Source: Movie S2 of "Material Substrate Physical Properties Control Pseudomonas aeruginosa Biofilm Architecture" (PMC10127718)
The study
The authors grow the bacterium Pseudomonas aeruginosa under flow in microfluidic channels whose floor is a thin, soft film of PEGDA hydrogel. They vary the PEGDA chain length (molecular weight) and concentration and follow how the bacteria colonize the surface.

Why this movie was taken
It compares strains and gels during early biofilm formation. Three panels side by side: left, wild-type PAO1 on 6 kDa, 10% PEGDA; center, wild-type PAO1 on 0.7 kDa, 10% PEGDA; right, a PAO1 ΔpilTU deletion mutant (labeled pilTU-), which lacks the machinery that retracts type IV pili, the filaments that power twitching motility, on 0.7 kDa, 10% PEGDA. The two gels have a similar elastic modulus. The images appear to be phase contrast, with no fluorescent marker; the methods give a 40x objective for early-stage time-lapses, with growth in LB at 25°C. One image about every 15 min; the printed clock runs from 0 to 15 h 30 min. Scale bar 50 µm.

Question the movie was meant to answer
How do the bacteria occupy the surface over time in each panel, and do gel type and loss of pilus retraction make a difference?

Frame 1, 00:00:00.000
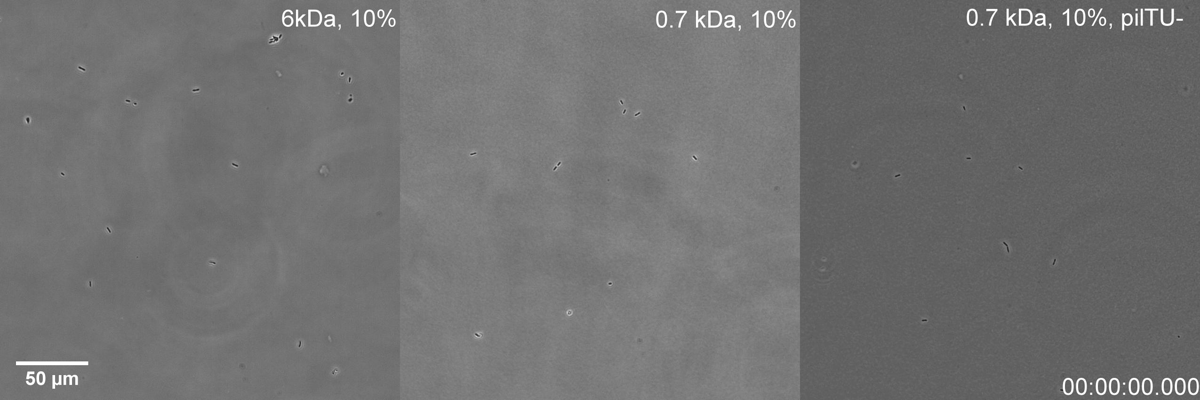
Pseudomonas aeruginosa is at the very start of surface colonization here: scattered single rods and a few pairs have settled on the hydrogel, with most of the surface still bare. Flow brings nutrients and carries off loosely held cells, so coverage will depend on attachment, division, and whether daughters stay together or move apart. Type IV pili matter to that last step. In work on other surfaces, the motor PilB extends these filaments, their tips stick, and PilT, helped by PilU, retracts them, dragging the cell forward in twitching. Without PilT and PilU, cells still make pili but cannot pull on them.

The two gels have similar stiffness but different chain length, so the wild-type panels ask whether the polymer network alters how cells spread, and the mutant asks whether any such behaviour needs retraction.

The starting populations are sparse in all three, roughly 15 to 20 cells or pairs on 6 kDa and about half that on each 0.7 kDa gel, a head start to remember when comparing coverage. On 6 kDa most rods lie flat, one looks pinched at mid-length and is probably dividing, and a small clump is already present. A single frame cannot show twitching, so no motility difference can be judged yet.

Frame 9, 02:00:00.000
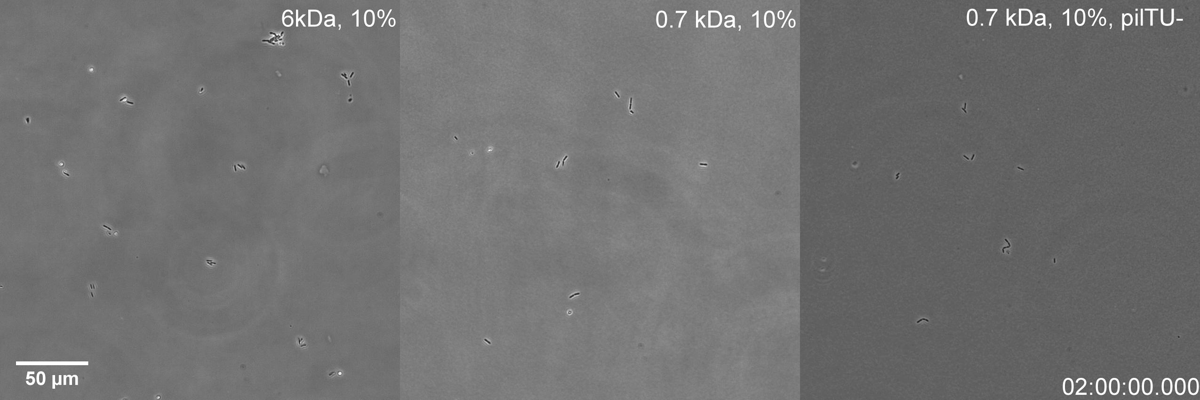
Attached cells are now growing and dividing, and on 0.7 kDa the wild type has begun to separate division from staying put. One rod there crawls about 25 µm over the two hours in small, steady steps, elongating into what looks like a dividing pair as it goes. Others shift shorter distances in different directions, which fits twitching better than passive drift with the flow. Some cells also vanish from their spots, so the count rises only from about 10 to about 14; whether they detached or crawled away cannot be settled at this spacing.

On 6 kDa, most daughters remain beside their founders: the initial clump has enlarged and several singles have become compact, branched groups. The mutant's cells lengthen and divide almost exactly in place, going from 8 to about 13 as bent pairs and a small knot, as expected if displacement needs pilus retraction.

Bright, round spots in both wild-type panels are probably cells tilted up or held by one pole. The numbers are still too small for a firm comparison.

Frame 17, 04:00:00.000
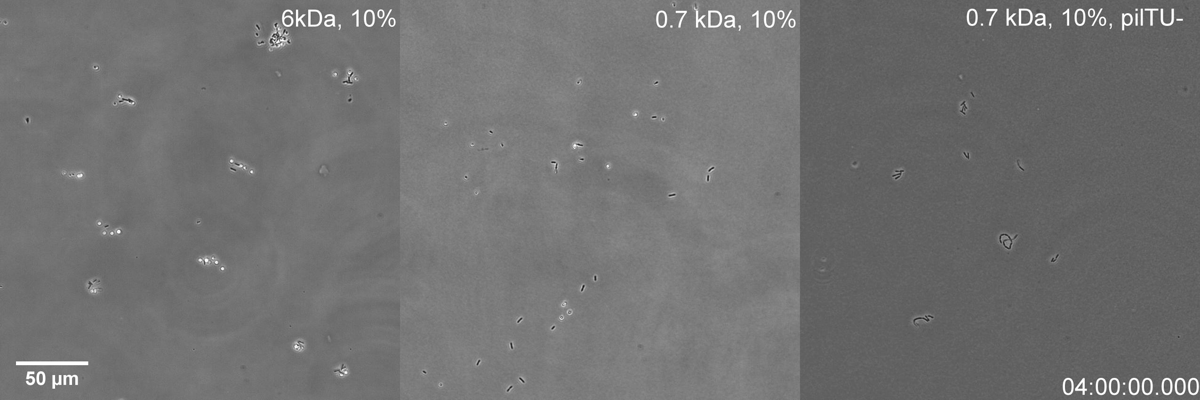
Wild-type cells on 0.7 kDa are now converting division into dispersal: the count roughly doubles or more, to about 25-30, yet most remain singles or loose pairs. The two founder groups in the lower half separate step by step into a loose diagonal string with gaps of many cell lengths. Spreading within both groups suggests active twitching, though cells arriving from outside may contribute.

On 6 kDa, descendants stay around their founders, and existing clusters enlarge. From about 2 h 45 min, many clustered cells become bright and round, and some groups flatten again later, so these cells are probably tilting reversibly on one pole. Retraction may still be pulling on them without carrying them far.

The mutant grows mostly in place: its largest knot curls into a closed loop of flat, connected cells. Its near-absence of bright cells hints that tilting also needs retraction. One founder pair shrinks, probably because a daughter detached.

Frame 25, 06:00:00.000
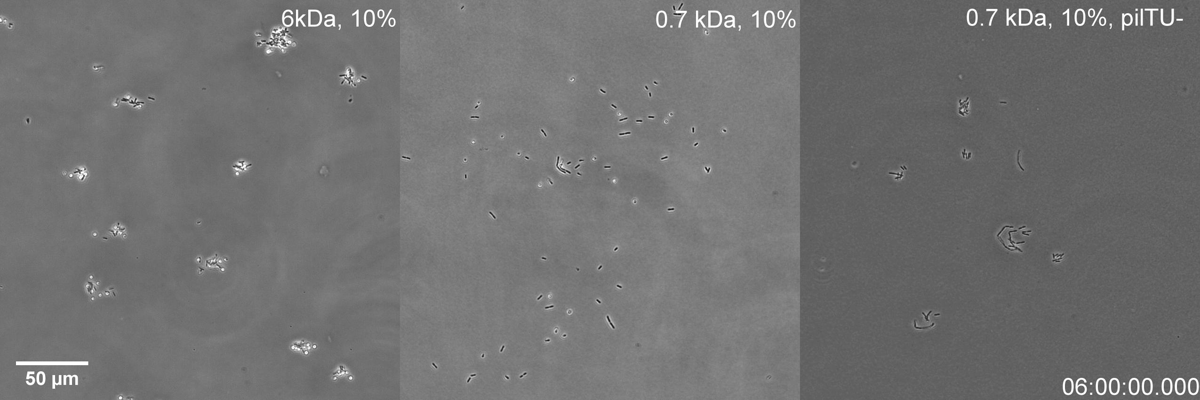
Retraction now seems to be moving wild-type cells on both gels, with opposite outcomes. On 6 kDa it probably gathers them: the string of mostly bright cells right of centre draws in, stragglers last, and shortens from about 25 µm at 5 h to about 14 µm at 5 h 30 min, a tight rosette. This is not general. A loose group left of centre pulls into a tight ring by 5 h but opens out again within half an hour, and the other elongated groups simply lengthen or thicken. Growth alone should widen a group, so the gathering cells are probably pulling on neighbours, or on material around them, though loss of outlying cells could contribute. On airway mucus, retraction is likewise proposed to compact aggregates (PMC10393179). Cells keep changing orientation between frames without leaving their cluster.

On 0.7 kDa the count again roughly doubles, to about 60, and the diagonal string broadens into a scattered field. Dispersal is not absolute: near the upper centre, several cells form a fan-shaped group.

The mutant's closed loop opens into nested arcs of flat cells, as expected if elongating, adhering daughters push and buckle one another. Its chains also lose pieces: the tail of the largest colony is gone between 5 h and 5 h 15 min, and one arm of a V-shaped chain between 5 h 15 min and 5 h 30 min, probably carried off by flow. Its cells still rarely look bright, strengthening the link between tilting and retraction; on agar, cells at the edge of ΔpilT colonies also all lie flat (PMC11868832).

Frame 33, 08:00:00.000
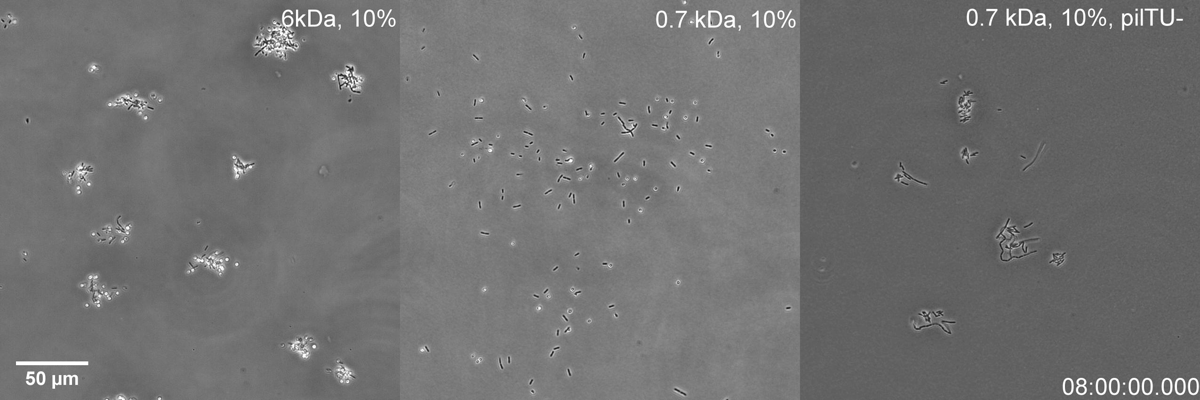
Twitching on 0.7 kDa now disperses even groups that had formed: the wild-type fan near the upper centre opens into a row by about 6 h 45 min and has scattered among its neighbours by about 7 h 15 min. The count rises from about 60 to roughly 115, and singles now occupy formerly bare outer areas, though some may have arrived from outside. Another small group has gathered to the upper right, so cells still gather in places as others scatter.

On 6 kDa, the same strain packs its growth into fixed clusters with bare gel between them. The rosette right of centre loosens again by 6 h 30 min without dispersing. The mid-left cluster extends flat chains, then is compact again by 8 h, as if cells were repeatedly released and pulled back in, probably by pili.

The mutant's colonies grow as adjoining flat chains. One chain folds into a V by 6 h 30 min, then its arms swing into line, and by 8 h it is a single chain of about 25 µm held at one end, with its pale free end probably lifted off the gel, beside a short separate rod. Growth, division and pivoting under flow probably suffice for this. Some cells in its compact knots look brighter, so crowding may also tilt cells, which weakens the link to retraction.

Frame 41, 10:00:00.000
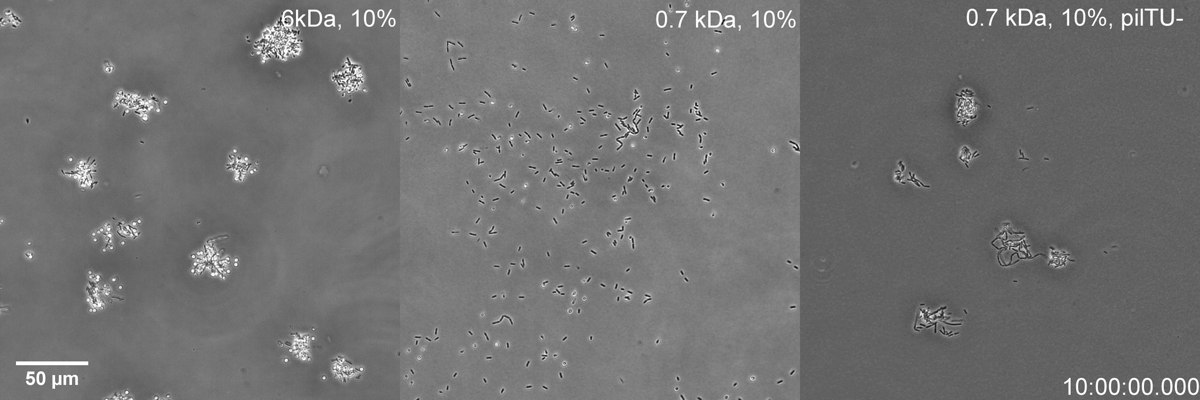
Wild-type cells on 0.7 kDa continue to turn growth into coverage: the count roughly doubles again, to about 230, mostly singles and pairs, and the gap between the upper and lower populations fills in. The branched group at upper right persists and enlarges while its members rearrange, so some contacts last at least two hours here as density rises.

On 6 kDa, wild-type growth still thickens fixed clusters. The small one right of centre pulls in its protruding arm by about 8 h 45 min and rounds up, again suggesting retraction. The bare gel gains almost no settlers; one late arrival near the left edge divides while mostly upright and becomes a small clump of its own.

The mutant shows a cost of growing as chains. Its tethered chain swings round, trails to one side and lengthens to about 37 µm, is still whole at 9 h 30 min, then is almost entirely gone by 9 h 45 min, leaving a short hook at its anchor and the small group that had been growing beside it. Without twitching this abrupt loss is probably detachment by flow, with drag acting on a long, weakly anchored chain. Its largest colony meanwhile bridges to a neighbouring knot through an extending chain, so the mutant can join groups by growth alone.

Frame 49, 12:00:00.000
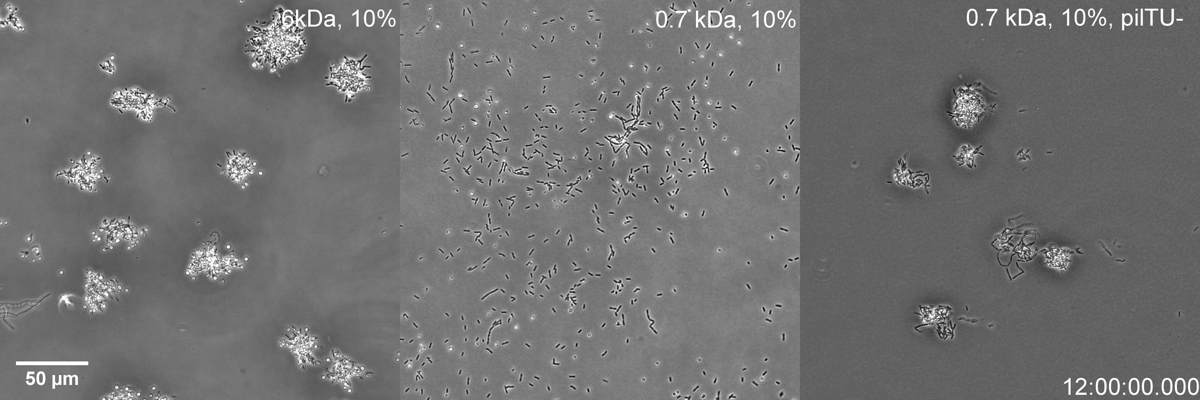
Wild-type cells on 0.7 kDa keep spreading their offspring, reaching roughly 450 cells by 12 h, with singles and pairs still dominating. Spacing is now tighter, and the persistent branched group at upper right stretches into a diagonal cluster with a brighter core, perhaps the first local build-up above the surface.

On 6 kDa, growth thickens the same clusters: the loose, two-part one left of centre fills its internal gap and becomes a single mass by about 11 h 45 min. The wild type also grows chains here. A pale, defocused chain tethered to the next cluster to the right lengthens to about 20 µm by 11 h 30 min, is gone from focus by 11 h 45 min, and only a short hook remains at 12 h. It probably broke off in the flow, though it may have lifted. At the left edge, long chains trail into view; at 11 h a piece lies separate from them, and from 11 h 15 min a bright, raised bundle sits just short of the lower-left cluster. It is probably that piece, torn off and caught, so flow may carry cells across gel they do not crawl over.

The mutant's upper colonies also become denser and brighter, while its largest still pushes out flat, bent chains. Compact, bright clusters therefore do not require retraction, so brightness alone is weak evidence for pilus pulling on 6 kDa; wide dispersal remains the clearest wild-type difference on 0.7 kDa.

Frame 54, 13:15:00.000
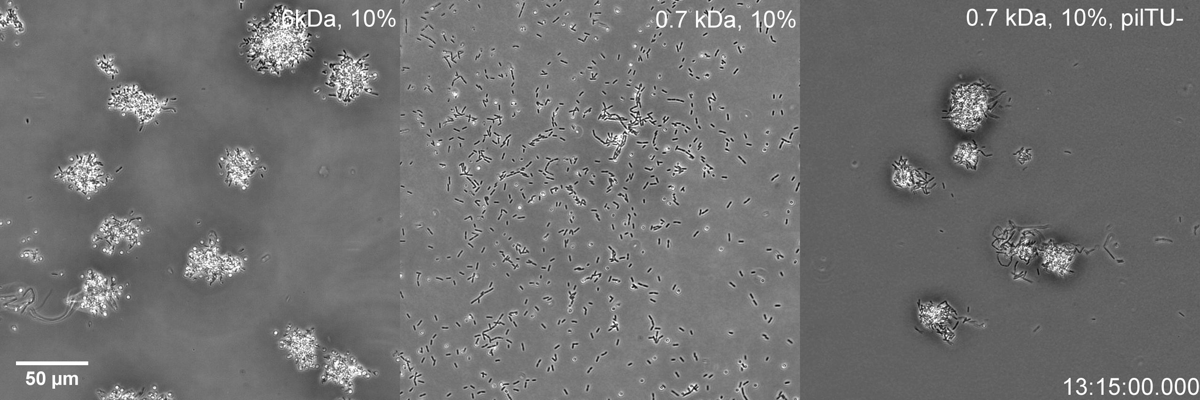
Wild-type cells on 0.7 kDa are still turning growth into coverage. The count climbs to roughly 600, mostly singles and short groups, and the sparser margins and lower area fill in. The upper-right group keeps rearranging and gains only about a third in area, with ups and downs on the way, so it probably sheds members to its surroundings as well as adding them.

On 6 kDa, the same strain enlarges its existing clusters, which become more solid and bristle with short rods at their rims while the gel between stays nearly bare. The raised bundle beside the lower-left cluster becomes joined to it by pale strands by about 12 h 45 min. The chains at the left edge lengthen and bend into loops, and by 13 h 15 min one forms a long arc that appears to reach this bundle. Such loosely anchored chains, moved by flow, are a possible way to link clusters without crawling.

The mutant's lower colony draws its loose, folded edge into a rounder, brighter mass, and its largest colony fills in some of its flat arcs. Rounding up therefore also happens without retraction, probably as crowded daughters pile upward. This further weakens my earlier case that compaction on 6 kDa needs pilus pulling, though the early gathering there is less easily explained by growth.

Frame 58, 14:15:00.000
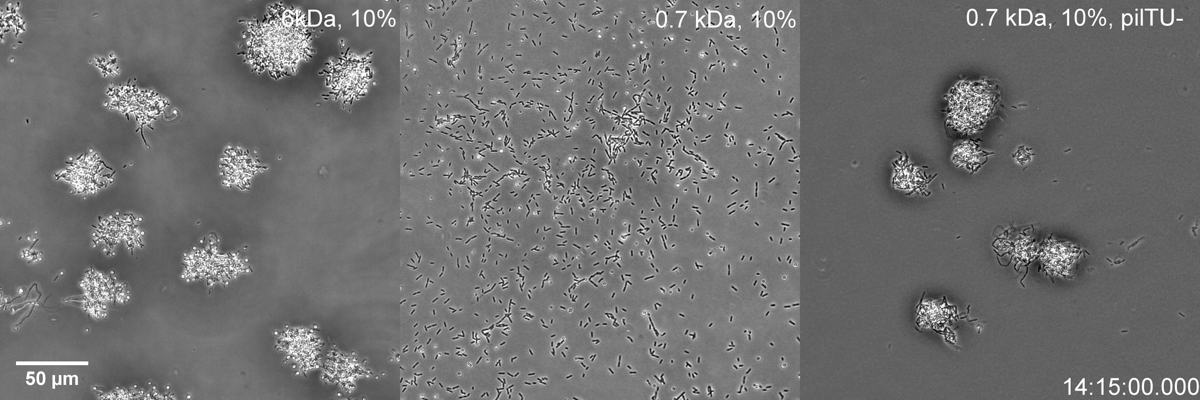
Wild-type cells on 6 kDa keep rearranging at the cluster rims without leaving to colonize the gel. Over 15 min steps, rods there switch between lying flat and standing as bright, round spots, while the small cluster right of centre gains only about 15% in area. Its new cells are probably stacking upward or being shed. The elongated cluster at upper left extends a thin chain from one short rod to about 15 µm in 45 min. That is too fast for one rod's growth, so cells are probably being pushed or drawn out of the cluster. The long arc that had reached toward the lower-left cluster is gone by 13 h 30 min, leaving a faint hook and shorter chains, so any bridge was brief.

On 0.7 kDa, wild-type coverage continues to fill in, to roughly 800 cells, and the upper-right group now looks broader and denser.

The mutant's largest colony thickens where it was flat, and its top colony nearly touches the knot below. Its outlying chain breaks into shorter pieces, again without spreading across the gel.

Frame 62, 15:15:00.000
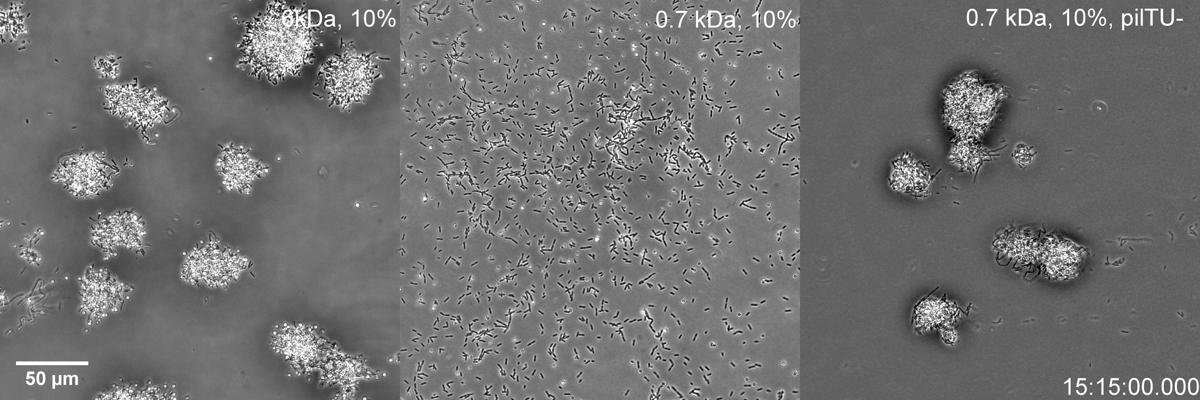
Wild-type clusters on 6 kDa now begin to meet by thickening in place. The two at lower right close their gap into a continuous mass, and the one at mid-left fills a notch in its rim. The thin chain from the upper-left cluster stays extended until about 14 h 45 min, then is a short stub with bright, round cells at its tip by 15 h. It was probably folded or pulled back, or lost its end, so it founded nothing new. Beside the mid-left cluster, a pair of cells becomes about three without spreading.

On 0.7 kDa, wild-type cells keep filling gaps, and more now touch in branched groups, especially in the upper half. Crowding probably makes contact unavoidable even for cells that twitch apart.

The mutant's top colony widens and joins the knot below, and its largest colony's two lobes fuse. Scattered rods lie in rows to one side of the colonies, perhaps shed cells caught downstream. Merging thus needs only growth, whereas wide, even dispersal is seen only in wild type on 0.7 kDa.

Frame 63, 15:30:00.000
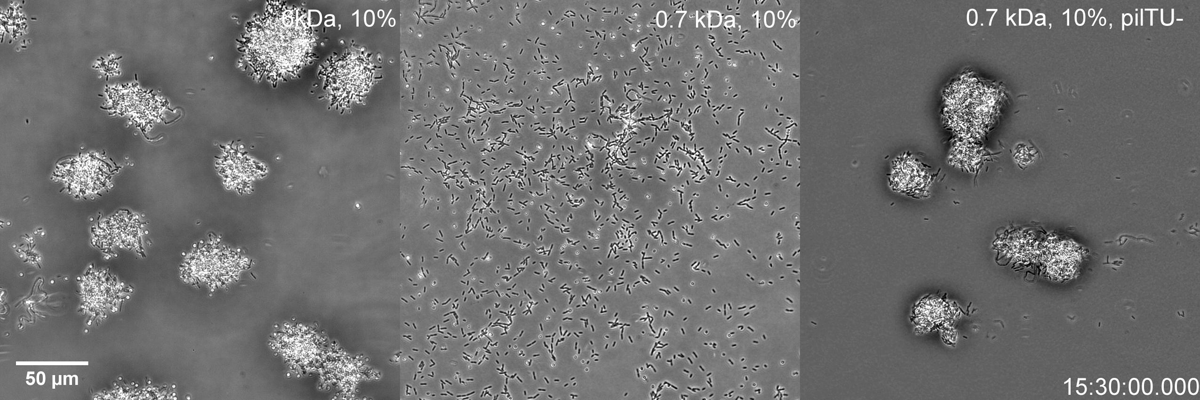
Wild-type cells on 6 kDa stay mobile at the cluster rims, yet still do not move out onto the gel. The three cells beside the mid-left cluster change from dark rods to bright, round spots almost in place, as expected if each swings upright on one pole. At the small cluster right of centre, bright cells at the tip now look like flat rods. The short, jagged projection beneath the upper-left cluster becomes a smooth, curved chain of about 18 µm with a pale, probably lifted end. That fits folded cells straightening, perhaps in the flow, and favours my earlier reading of folding over loss of the end.

Wild-type cells on 0.7 kDa and the mutant colonies barely change, so the contrast stands: spreading in one, clusters in the others. Wide coverage on 0.7 kDa therefore probably needs retraction, while on 6 kDa a working retraction system is not enough. Without a mutant on 6 kDa, this movie cannot show whether retraction helps build those clusters.

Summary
Attached *P. aeruginosa* cells divide on the gel under flow, and the surface pattern depends on whether daughters move apart. At 0 h all panels hold sparse founders, more on 6 kDa. By 2 h a wild-type rod on 0.7 kDa has crawled about 25 µm. Over the first 4 h a cell's typical step per 15 min is about 3 µm there, 1 µm on 6 kDa and 0.3 µm for the mutant. The 0.7 kDa wild type reaches about 60 cells by 6 h, 230 by 10 h and roughly 800 by 14 h 15 min, mostly singles and short groups, with branched contacts as space fills.

On 6 kDa, wild-type daughters stay with their founders. Many become bright and round from about 2 h 45 min, probably standing on one pole, and one string tightens between 5 h and 5 h 30 min before loosening again. The clusters then thicken, trail chains that can break, and two merge by 15 h 15 min, with mostly bare gel between.

The mutant on 0.7 kDa grows in place as flat, buckling chains (4 to 10 h), which repeatedly lose pieces, crowd into bright mounds by 14 h 15 min and fuse by 15 h 15 min. Wide dispersal probably depends on pilus retraction, whereas mounds can form by growth alone.

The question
Partly answered. Gel type makes a clear difference to the pattern: at 6, 10 and 15 h 30 min, wild type covers 0.7 kDa as scattered cells but forms separate clusters on 6 kDa, despite starting there with more cells. At 10 h about 63% of the field on 0.7 kDa lies within 10 µm of a cell, against 33% on 6 kDa and 23% for the mutant. On other gels, softness alone slows twitching and gives dense colonies (PMC10259483); here the similar modulus makes stiffness an unlikely explanation, though the frames do not identify the gel property responsible. Loss of PilT and PilU also matters on 0.7 kDa: the mutant makes isolated colonies instead of spreading (10 to 15 h 30 min). This supports twitching as the cause of spreading. In another movie of the study, tracks over one hour are also much shorter on 6 kDa than on 0.7 kDa, but that 0.7 kDa gel is at 20%. The limits are one field per condition, unequal founders, 15 min spacing, possible arrivals and losses, and no mutant on 6 kDa.

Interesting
1. Wild-type cells on 6 kDa gather from a loose string of about 25 µm into a tight rosette of about 14 µm between 5 h and 5 h 30 min, then loosen by 6 h 30 min. Pili may pull cells together where they cannot carry them far, as proposed for aggregates on mucus (PMC10393179). Confidence is low to moderate, because other groups do not tighten lastingly, cell loss could contribute and the mutant also rounds up later. Labelled pili, second-scale imaging and ΔpilTU on 6 kDa would test it.

2. Wild-type cells on 6 kDa switch between flat and bright, round, even at cluster rims at 15 h 30 min. They may be tilting reversibly because the gel holds one pole better than the cell side. About a quarter of wild-type cells on 0.7 kDa also look upright at 4 to 8 h, while early mutant cells almost never do, in line with flat ΔpilT colony edges on agar (PMC11868832). Tilting is likely; its cause is a guess. Confocal imaging with labelled poles, in pilus and flagellar mutants, would help.

3. The mutant's tethered chain, about 37 µm long, almost vanishes between 9 h 30 min and 9 h 45 min, leaving its anchor. Chains are not special to the mutant: on 6 kDa, wild-type chains also disappear, and a piece separated from one at 11 h probably lodges beside another cluster by 11 h 15 min. Long, weakly anchored chains may be shed by flow where cells do not disperse. Confidence is moderate, since the departures themselves were not caught. Faster imaging at several shear rates, with downstream collection, could show whether shed pieces seed new colonies.

